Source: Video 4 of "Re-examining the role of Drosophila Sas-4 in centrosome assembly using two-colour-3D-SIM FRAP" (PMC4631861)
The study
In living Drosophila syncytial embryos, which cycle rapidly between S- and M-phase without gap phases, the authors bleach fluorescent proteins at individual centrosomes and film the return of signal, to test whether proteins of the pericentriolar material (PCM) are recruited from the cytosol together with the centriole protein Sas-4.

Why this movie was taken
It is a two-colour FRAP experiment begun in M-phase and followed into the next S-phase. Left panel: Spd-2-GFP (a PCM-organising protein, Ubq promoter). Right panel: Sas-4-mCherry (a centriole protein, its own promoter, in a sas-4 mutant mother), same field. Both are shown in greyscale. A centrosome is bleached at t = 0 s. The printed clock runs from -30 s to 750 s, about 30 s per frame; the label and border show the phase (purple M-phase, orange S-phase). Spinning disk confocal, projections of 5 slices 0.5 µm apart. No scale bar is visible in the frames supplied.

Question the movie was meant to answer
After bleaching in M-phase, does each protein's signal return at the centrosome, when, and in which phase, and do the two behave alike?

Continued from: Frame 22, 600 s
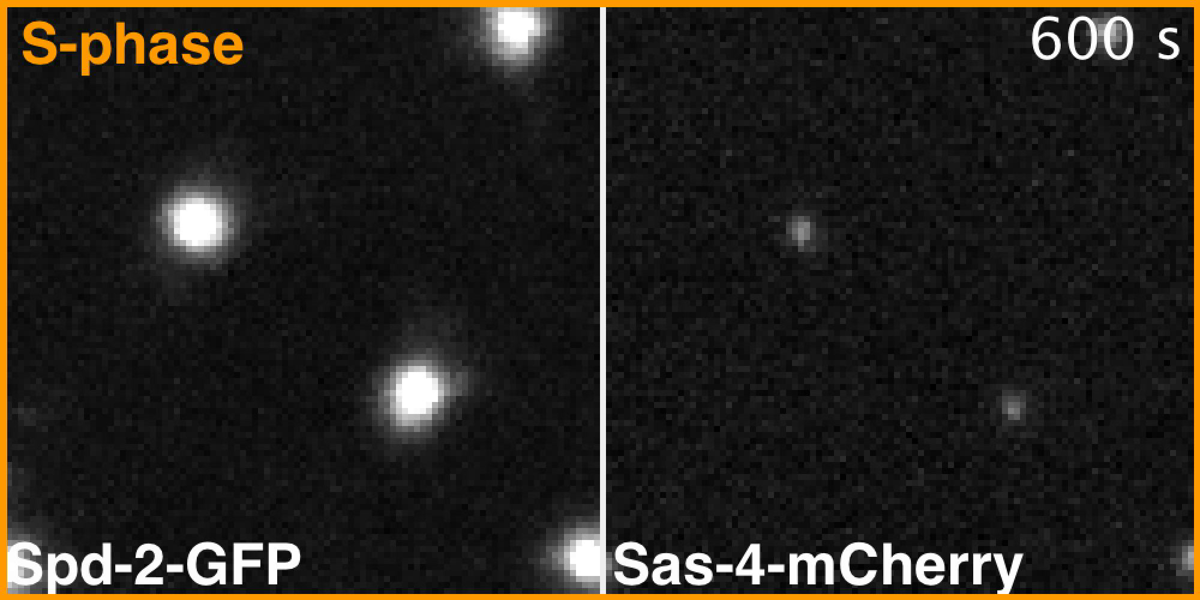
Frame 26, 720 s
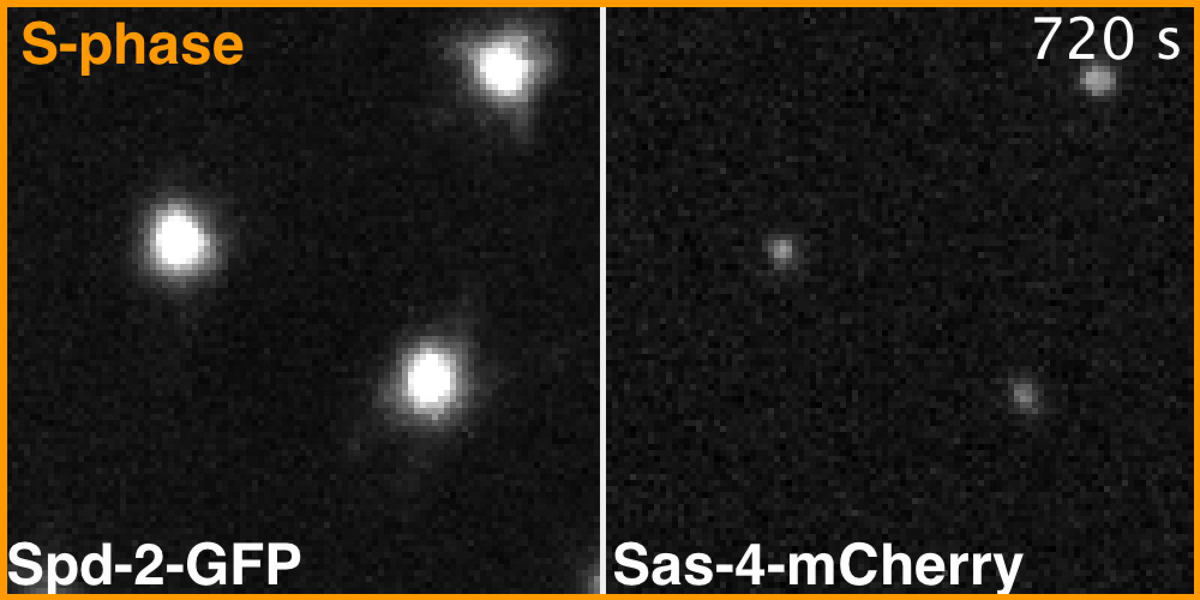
Both new centrosomes hold their fresh Sas-4 without a clear further gain, so incorporation may be levelling off, as known for daughter centrioles, whose growth stops in mid to late S-phase (PMC5881511). Their Sas-4-mCherry spots stay distinct and similar, while an unbleached centrosome moving farther into the field beside them carries a larger, brighter one by 720 s. That replaces the lost comparison and fits the earlier reading: an unbleached centrosome shows both old and newly added Sas-4, whereas the bleached centrioles' own Sas-4 stays dark and probably only the growing daughters are visible. Focus could contribute to the difference.

Spd-2-GFP still rises, by about 12% at the pair, so the PCM continues to enlarge after Sas-4 has flattened. The lower bleached centrosome sends out a broad flare at 630 s and a thin one at 660 s, stretches at 690 s, then rounds up with faint tails. The unbleached neighbour's flares become prominent by 720 s.

Sustained separation has nearly stopped, as spacing fluctuates by several percent for little net gain, though the pair's axis still turns. The centrosomes have probably neared opposite sides of the unlabelled nucleus, ready to form spindle poles.

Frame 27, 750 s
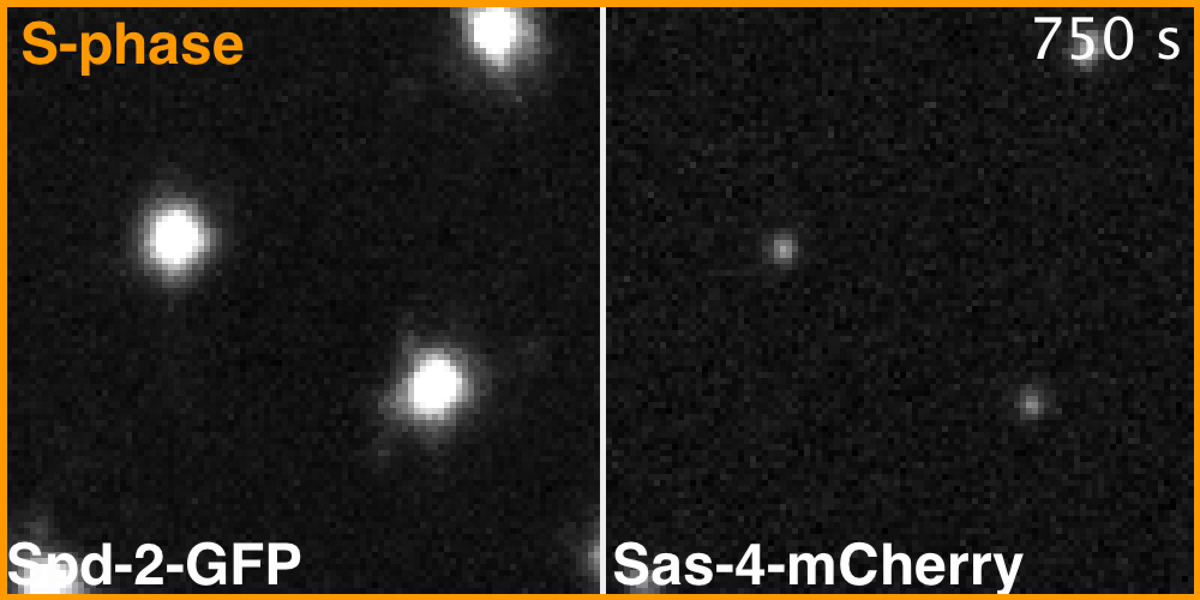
Both new centrosomes end the movie in S-phase still holding the Sas-4 they gained after mitosis, with no clear further increase, so incorporation may have levelled off. Each small Sas-4-mCherry spot stays beneath its bright Spd-2 focus, and summed Spd-2 is also steady over this last step. The unbleached neighbour is leaving the field, so it no longer gives a fair Sas-4 comparison.

The pair moves only about 4% farther apart, within its recent fluctuations, consistent with migration being nearly complete. The lower centrosome's PCM flares change again: its outer tails shrink and a short projection appears on another side, so its scaffold edge is still being remodelled, probably by microtubules.

Over the whole movie, Spd-2 returned within 30 s in M-phase, whereas Sas-4 first rose above noise at both centrosomes at 360 s and was distinct at 390 s, in S-phase. Spd-2 therefore does not need matching Sas-4 incorporation, which argues against stable co-delivery, though a transient carrier remains possible. The Sas-4 timing fits daughter-centriole assembly, but mother and daughter are not resolved here.

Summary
Centrosomes in the fly syncytium draw Spd-2 and Sas-4 from a shared maternal cytosol but handle them differently. Before the bleach, the mitotic centrosome held a broad Spd-2 cloud around a compact Sas-4 spot. After the bleach at 0 s, Spd-2 reappeared by 30 s and grew into a bright, elongated cloud by 210 s, so the PCM takes up Spd-2 continuously in M-phase. Sas-4 showed only a brief hint at 120–180 s, about 6% of its original peak or less. The cloud became faintly two-lobed by 270 s and formed two foci at 300 s, on entry into S-phase, probably as the centrioles disengaged and each organised its own PCM. Sas-4 rose above noise at both foci by 360 s and was distinct by 390 s, probably as daughter centrioles assembled. The weaker spot later approached its partner, and both levelled off near half or less of the original peak. Summed Spd-2 at the pair meanwhile rose by more than half between 390 and 720 s, consistent with S-phase PCM growth before mitosis. The two centrosomes moved apart until about 600 s, probably around an unlabelled nucleus, then gained only about 7% in spacing by 750 s.

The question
The movie answers clearly for this centrosome: both proteins return, but not together. Spd-2 returns in M-phase, faint at 30 s and strong by 150–210 s. Sas-4 is absent at 210 s, while an unbleached neighbour still shows it, and returns only in S-phase, above noise at 360 s and distinct at 390 s; it persists at 510 and 750 s. Spd-2 recruitment therefore does not require matching Sas-4 incorporation, which argues against stable co-delivery. Companion movies agree: after an S-phase bleach Sas-4 is detectable at 30 s, so the M-phase delay is not just slow detection, and a GFP-Cnn centrosome bleached in M-phase regains clear Sas-4 only in S-phase.

The mechanism is answered only partly. A carrier that leaves at once, or Sas-4 below detection, is not excluded. Saturated Spd-2 cores make its recovery and growth minimum estimates, S-phase growth cannot be separated from exchange, and one centrosome provides no measure of variability.

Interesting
1. The sister centrosomes regain Sas-4 unequally at 390–510 s, then become closer by 600 s. The old mother and former daughter may start duplication at different times. Confidence is low, because focus could contribute and the sisters in the companion GFP-Cnn movie are more nearly equal at most times. Deeper stacks with a centriole-age marker, across many pairs, would test it.

2. Spd-2 scaffolds produce brief S-phase flares, as at 480–510 and 630 s, on bleached and unbleached centrosomes alike. Microtubules may be pulling scaffold outward, as known for other outer PCM proteins (PMC4542290). The flares are clear; their cause is uncertain. Imaging microtubules faster, with acute depolymerisation, would test it.

3. Sas-4 rises above noise about 60 s after the two foci are first seen apart at 300 s. Centrioles may need a preparatory step between disengagement and Sas-4 loading. Confidence is low to moderate, since slow accumulation below detection would look the same. More sensitive imaging of Sas-4 with Sas-6 or Ana2, which act early in daughter assembly, would separate these possibilities.

